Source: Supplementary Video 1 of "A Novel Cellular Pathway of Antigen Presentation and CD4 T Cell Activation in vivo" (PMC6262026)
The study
The authors immunize mice with antigen plus the nanoparticle adjuvant ISCOMATRIX and ask where the antigen and adjuvant go, and which cells present antigen to CD4 T cells in the draining lymph node.

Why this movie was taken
To watch T cells and candidate antigen-presenting cells together in living tissue. A LysM-EGFP mouse was immunized in the footpad with ovalbumin (OVA) and ISCOMATRIX; about 20 h later (the main text says 24 h) the popliteal lymph node was surgically exposed under anaesthesia and imaged by multiphoton microscopy. Red: DsRed OTII T cells, which are specific for OVA. Green: GFP+ myeloid cells, which the authors call monocytes; neutrophils in this mouse line are also GFP+, and brighter. White: overlap of the red and green signals, the authors' readout of contact. Single panel; the printed clock runs from 0 to about 27 min, roughly 68 s per frame if evenly spaced. Scale bar 100 µm.

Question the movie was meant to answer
Do OVA-specific T cells come into contact with GFP+ cells in the draining lymph node after this immunization, and if so, where and for how long?

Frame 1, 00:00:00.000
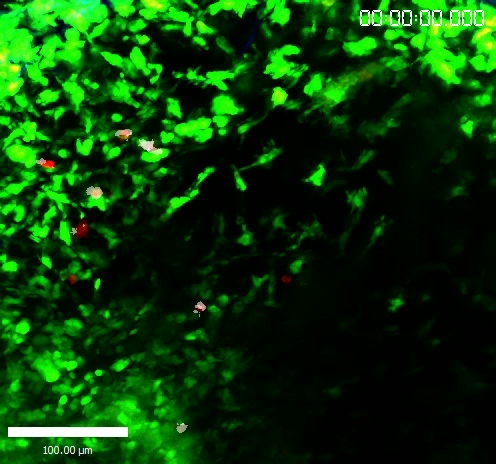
In this draining popliteal lymph node, innate cells recruited by the vaccine share tissue with the few T cells able to recognise its antigen. Normally, OVA and cells carrying it arrive from the footpad through lymph, while monocytes and neutrophils also enter from blood. OTII CD4 T cells crawl through the node, testing cell surfaces for OVA peptide on MHC class II. A match typically slows or stops them, so contact duration is the informative measurement.

About 20 h after immunization, the node is already heavily infiltrated: LysM-GFP+ cells pack one side of the field and thin out into a region holding only scattered, elongated cells with processes, probably migrating or probing. That sparse region could be a follicle or deeper cortex, but no marker identifies it. The brightest compact cells may be neutrophils, so GFP alone does not establish monocyte identity.

Fewer than ten DsRed OTII cells are visible, mostly within or beside the infiltrate. Most already carry overlap signal, some over nearly the whole cell and others only at one edge; at least two show none. T cells and GFP+ cells are therefore closely apposed at the outset, but in such crowding some apposition is expected by chance. One frame cannot show whether these pairs are stable, or whether antigen is being presented.

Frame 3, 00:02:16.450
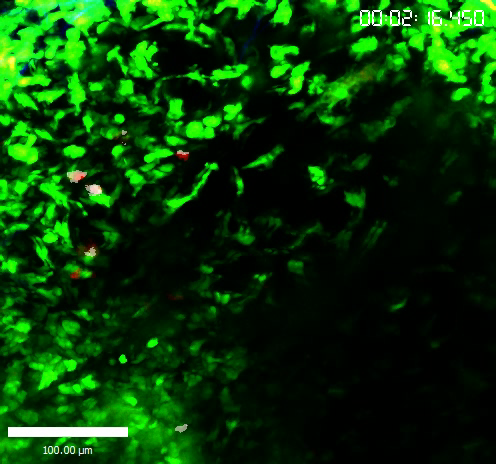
OTII cells are behaving differently within the same infiltrate: some keep searching while one stays put. Two T cells crawl about 30 µm in 2.3 min, roughly 12-13 µm/min, within the usual range for searching CD4 T cells. One heads toward the sparse region, and its overlap shrinks from nearly the whole cell to one edge. The other crawls out of the crowd toward the arrested cell, and its overlap grows. Because they travel several cell lengths, their overlap probably reflects brief brushes with successive GFP+ cells.

A third T cell barely moves and keeps extensive overlap beside the same GFP+ cell, making it the best candidate for a stable, perhaps antigen-dependent, contact. But another nearly stationary T cell has no overlap, so arrest alone does not identify a GFP+ partner; it may be held by an unlabelled dendritic cell.

Other T cells fade, perhaps by leaving the imaged depth. The isolated overlap patch deep in the lower infiltrate vanishes and returns, but in the gap a faint DsRed signal remains in its place, so it probably marks a dim T cell near the limit of what is scored.

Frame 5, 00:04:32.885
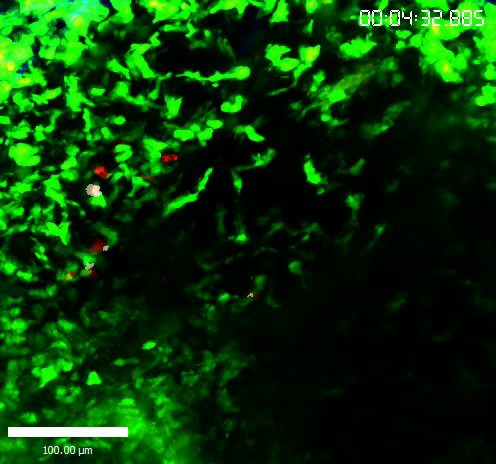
Only one T cell-GFP+ cell pairing is holding; the others look brief. The arrested OTII cell stays beside its GFP+ neighbour with overlap across most of its body, so the association has lasted at least 4.5 min. That fits antigen-dependent stopping, but does not prove it.

The two crawling T cells lose all overlap. One passes next to the arrested cell at about 9 µm/min, apparently without stopping. The other pauses at the infiltrate's edge, then turns back toward it, as a searching T cell would. It now lies against GFP+ cells yet scores no overlap, so the readout can miss apposition, and its abrupt loss need not mean physical separation.

Below them, a slower T cell (about 3 µm/min) loses and regains a small overlap patch, suggesting local probing. Another faint T cell with overlap appears in the sparse region. The GFP+ cells also crawl and change shape, so either partner can make or break a contact.

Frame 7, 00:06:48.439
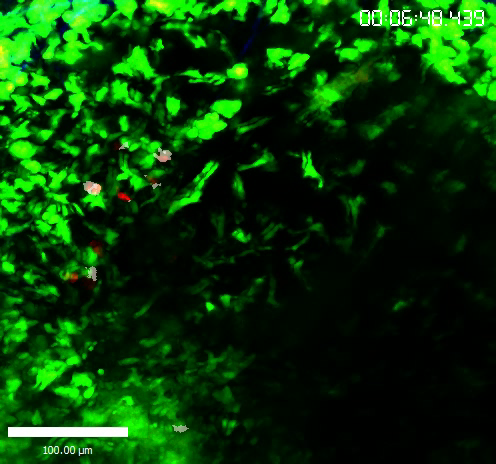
OTII cells keep sampling the infiltrate in two modes, brief passing contact and prolonged arrest. The arrested T cell remains on the same GFP+ neighbour with extensive overlap, now for about 6.8 min. The searcher beside it crawls on toward the infiltrate's edge at 11-14 µm/min, and overlap covers it halfway through, then almost disappears. Overlap this brief on a cell that never slows suggests a passing touch without a stop signal, or mere crowding.

The T cell that turned back now slows to about 4-5 µm/min against GFP+ cells; its overlap spreads from one edge to most of the cell. It may be starting a longer contact, though many cells look doubled or streaked in this frame, so tissue motion could inflate the overlap.

Two dimmer T cells, one higher in the infiltrate and one at its lower edge, stay within about 6 µm while overlap against them grows or shrinks, as slow local probing would produce.

Nearby, GFP+ cells gather into a compact bright cluster, possibly neutrophils. The sparse-region T cell disappears. The lower overlap patch returns where only a trace of DsRed signal showed at 4.5 min, so it probably belongs to a dim T cell.

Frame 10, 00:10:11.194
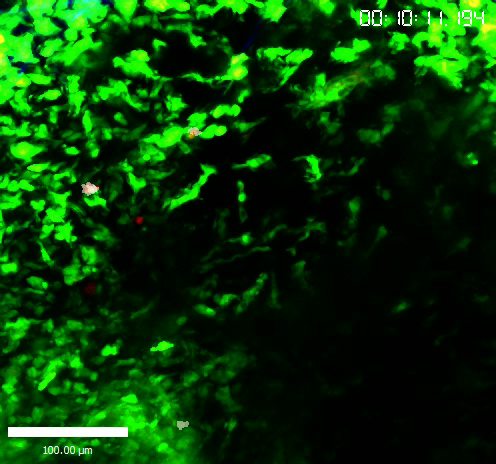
The arrested OTII cell holds its place beside the same GFP+ neighbour with extensive overlap, now for about 10.2 min. Such persistence is harder to explain as a chance brush, though it still does not show antigen presentation.

The T cell I thought might be settling into a longer contact is not stopping: it crawls steadily at about 10 µm/min into the bright GFP+ cluster, which loosens into a chain around it. Its overlap persists throughout but shifts from most of the cell to one side, so it is probably sliding over several GFP+ cells. Lasting overlap therefore need not mean one lasting partner.

The other searcher regains overlap briefly while crawling at 10-11 µm/min, then loses it, rounds up and stays put for the last minute at the infiltrate's edge. That may be a pause, or contact with an unlabelled cell. Several fainter T cells disappear, perhaps leaving the imaged depth.

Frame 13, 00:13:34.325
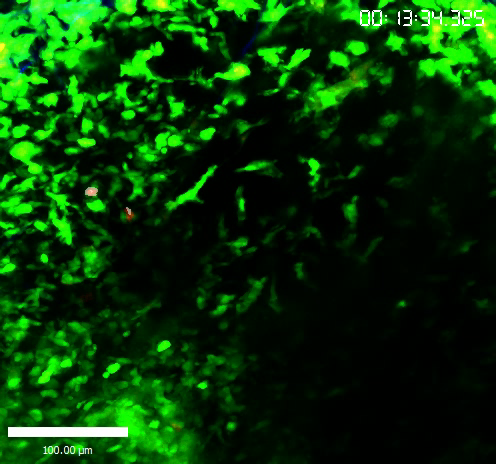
The OTII cells separate more clearly into a sustained arrest and shorter stops. The arrested T cell has now kept its position and extensive overlap for about 13.6 min, while its GFP+ neighbour changes from elongated to compact. This continues to fit antigen-dependent stopping, though one changeable partner, or several in turn, could lie beside it.

The T cell in the bright GFP+ cluster slows from about 10 to 3 µm/min for two minutes, then vanishes. As the GFP+ chain breaks up, it sits in a gap yet is still covered by overlap, so the readout may be catching a dim cell above or below it rather than those neighbours.

The rounded searcher was only pausing: it elongates and creeps back toward the infiltrate at 2-5 µm/min, gaining a small overlap patch on its infiltrate-facing side, probably an early touch.

The lower overlap patch disappears again, leaving a DsRed cell plainly visible in its place. A T cell therefore sits among GFP+ cells there while the score switches on and off.

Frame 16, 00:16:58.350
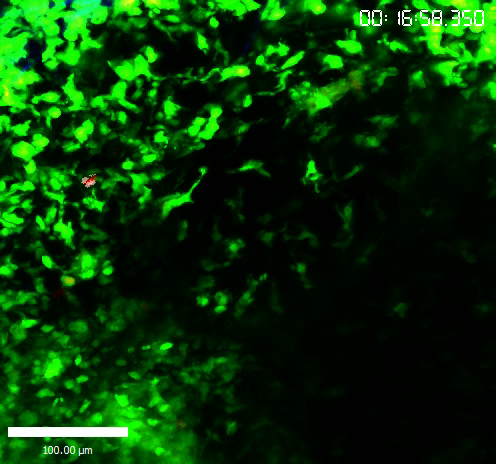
The long-arrested OTII cell shifts its position without resuming its search. Until about 14.7 min it barely moves. It then elongates, with a tip free of overlap pointing away from its familiar GFP+ neighbour, and moves roughly 8 µm, first at about 3 and then 5 µm/min, well below the searchers' 9-14 µm/min. The neighbour changes shape but stays put, so a gap opens between the two cell bodies. Yet overlap persists in patches around a DsRed-only strip. The T cell may be repositioning, leaving or joining another partner; the persistent overlap may include dimmer GFP+ cells or thin processes against it.

The searcher's new touch is short: its overlap, seen at about 12.5 and 13.6 min, is gone by 14.7 min, so it lasted between one and a little over three minutes. The T cell crawls outward along the infiltrate's edge at about 8 µm/min, then disappears, probably by leaving the imaged depth.

Deeper in the infiltrate, a compact GFP+ cell also shows DsRed-channel signal without scored overlap, at the spot where a nearly stationary DsRed cell sat earlier. A T cell lying above or below it, autofluorescence, bleed-through or ingested T cell material are all possible.

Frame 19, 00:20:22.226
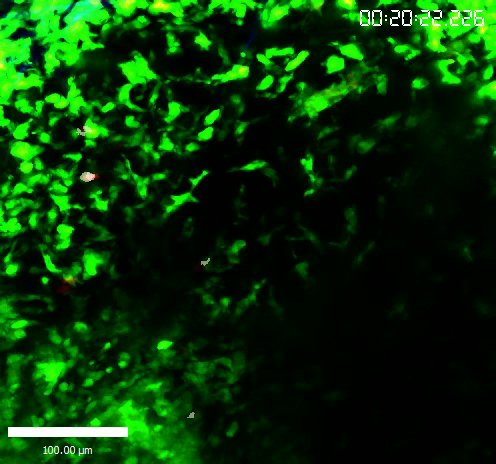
The long-arrested OTII cell settles again after its small shift rather than leaving. It creeps at about 3 µm/min, then stays within a few micrometres, still slightly elongated. Overlap gathers over most of the cell but spares a tip facing the sparse region. Overlap has now lasted about 20 min, yet its former GFP+ neighbour lies across a clear gap, so any partner is probably dim or lies above or below it.

Out in the sparse region, a dim T cell appears at 20.4 min with overlap on the side facing thin GFP+ processes. Contact is therefore possible outside the dense infiltrate, where crowding explains it less easily.

The lower overlap patch drifts toward the sparse region at 5-7 µm/min while shrinking, as a dim crawling T cell would. Another DsRed cell brightens and comes to abut a compact GFP+ cell, but overlap there is only momentary: apposition without a sustained score.

Higher in the infiltrate, overlap appears and then sits against a GFP+ cell about 24 µm away. One T cell could have crossed at roughly 20 µm/min, but a faint DsRed signal remains near the first site, so two T cells fit as well. That GFP+ cell already carried DsRed-channel signal, so a new contact is uncertain.

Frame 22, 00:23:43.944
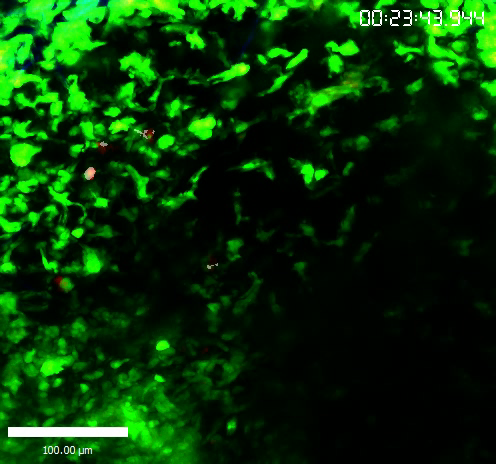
The long-arrested OTII cell keeps its stop: it shifts under 5 µm in 3.4 min, rounds up and carries overlap over nearly its whole body, now for about 23.7 min. It has retracted its free tip, but a bright partner is still not evident.

Higher in the infiltrate, the uncertain contact now looks like a real but short encounter. A DsRed cell slips from beneath the GFP+ cell between about 21.5 and 22.6 min, and the GFP+ cell moves off, still carrying its own DsRed-channel signal. That signal therefore was not simply the T cell. Nearby, another T cell appears and lingers within a few micrometres for two minutes, while its overlap shrinks to thin streaks, probably as it probes.

In the sparse region, the dim T cell stays among thin GFP+ processes. Overlap covers most of it at about 21.5 min, vanishes by 22.6 and returns as a trace at 23.7, although DsRed and GFP-channel signals still lie together in between. It may be probing those processes, or the score may be dropping out.

Deeper down, a DsRed cell and compact GFP+ cell remain side by side and change orientation, yet score no overlap. The readout can therefore miss lasting apposition, as well as flag contacts without an obvious partner.

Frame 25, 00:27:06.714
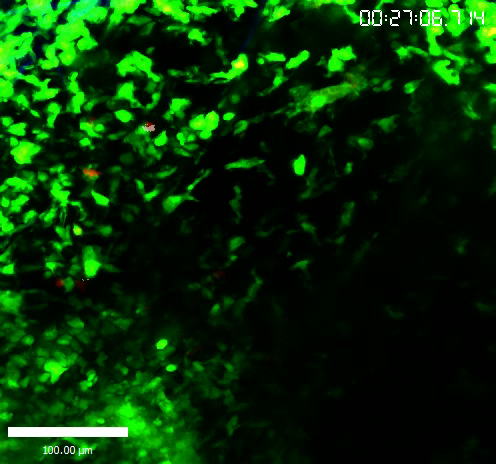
The long-arrested OTII cell still holds its place, but its overlap score stops before its arrest does: overlap covers most of the cell at about 26 min and is gone at 27.1, although the cell has only elongated on the spot. GFP-channel signal still fills it at more than half the DsRed level, much as in the scored frames, so a partner has not clearly left. Bleed-through from DsRed is an unlikely source, because comparably bright unscored T cells elsewhere carry far less GFP-channel signal. A dim GFP+ cell or process above or below, or GFP+ material acquired from one, fits better.

Higher in the infiltrate, the lingering T cell stays within about 6 µm, while its overlap spreads over most of the cell and then shrinks to one side, consistent with probing. Its neighbour moves against GFP+ cells and holds overlap for about two minutes before losing it. The deeper DsRed-GFP+ pair stays together, still essentially unscored, and the sparse-region T cell likewise remains by thin GFP+ processes without a score.

Overall, OTII cells repeatedly come close to GFP+ cells, mostly within the infiltrate and usually for minutes; one scores for about 26 min. Whether those cells present OVA remains untested here.

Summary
About 20 h after OVA-ISCOMATRIX immunization, LysM-GFP+ cells crowd one side of the popliteal node, and a few OTII cells move among them. T cells search by crawling over other cells' surfaces, and matching peptide-MHC II typically makes them stop. Both behaviours appear here. From 0 to about 10 min, two searchers crawl mostly at 9-14 µm/min, gaining and losing overlap as they pass GFP+ cells. One pauses near 10 min, moves on and disappears by about 16 min; the other slows inside a GFP+ cluster, then vanishes by 13.6 min.

Another OTII cell stays nearly stationary, creeps roughly 10 µm around 15-18 min, then settles again. Its overlap lasts until about 26 min and is absent at 27.1, although the cell and the GFP-channel signal within it remain. After 20 min, a dim T cell lingers among thin GFP+ processes in the sparse region, and others probe higher in the infiltrate with changing overlap. GFP+ cells also move and reshape, so either partner can make or break a contact.

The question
Partly answered. OTII cells come close to GFP+ cells, mainly within the dense infiltrate and at its edge, with only occasional overlap in the sparse region. Most overlaps last from a single frame to a few minutes. One cell scores from 0 to about 26 min, as the frames at 0, 4:33, 13:34 and 20:22 show; at 27:07 it has no overlap. In other work, nearly all OTII contacts with OVA peptide-loaded dendritic cells exceeded 5 min while nonspecific T cell contacts were shorter (PMC6682365), so this long stop fits antigen recognition and the brief ones need not. From about 17 min, however, it has no obvious bright partner. The score also misses cells lying side by side and can drop out while both signals remain, so these durations describe signal overlap, not proven contact. Chance matters too: a T cell-sized disc placed at random in the infiltrate touches GFP+ signal in about 80-90% of trials. Without an antigen-free or nonspecific T cell control, chance crowding cannot be excluded. GFP cannot separate monocytes from neutrophils, and presentation is not measured.

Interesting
1. The arrested T cell remains arrested after a gap opens beside its original GFP+ neighbour. An unlabelled dendritic cell may hold it, or a dim GFP+ cell above or below. GFP-channel signal persists inside it and is too strong to be simple DsRed bleed-through, which favours some GFP+ material there. Arrest is clear; the partner is not. A CD11c reporter, three-dimensional imaging and MHC II blockade would test this.

2. Some GFP+ cells appear sessile: an elongated cell at the infiltrate's edge and a large compact one inside it keep their places for 27 min while changing shape, as many neighbours rearrange. I earlier guessed that elongated cells were migrating; some may instead be resident macrophages. Persistence is moderately certain, identity is not. Tracking with CD169, F4/80 and Ly6G labels would help.

3. Some compact GFP+ cells carry DsRed-channel signal without overlap, including one deep in the infiltrate at 27:07. Its DsRed signal more than doubles in the last minute without a rise in GFP, which steady bleed-through or autofluorescence would not explain; a T cell sliding above or below it is a simple alternative. Other such cells may have ingested T cell material. Confidence is low; spectral imaging, three-dimensional views and mice without DsRed T cells would distinguish these.

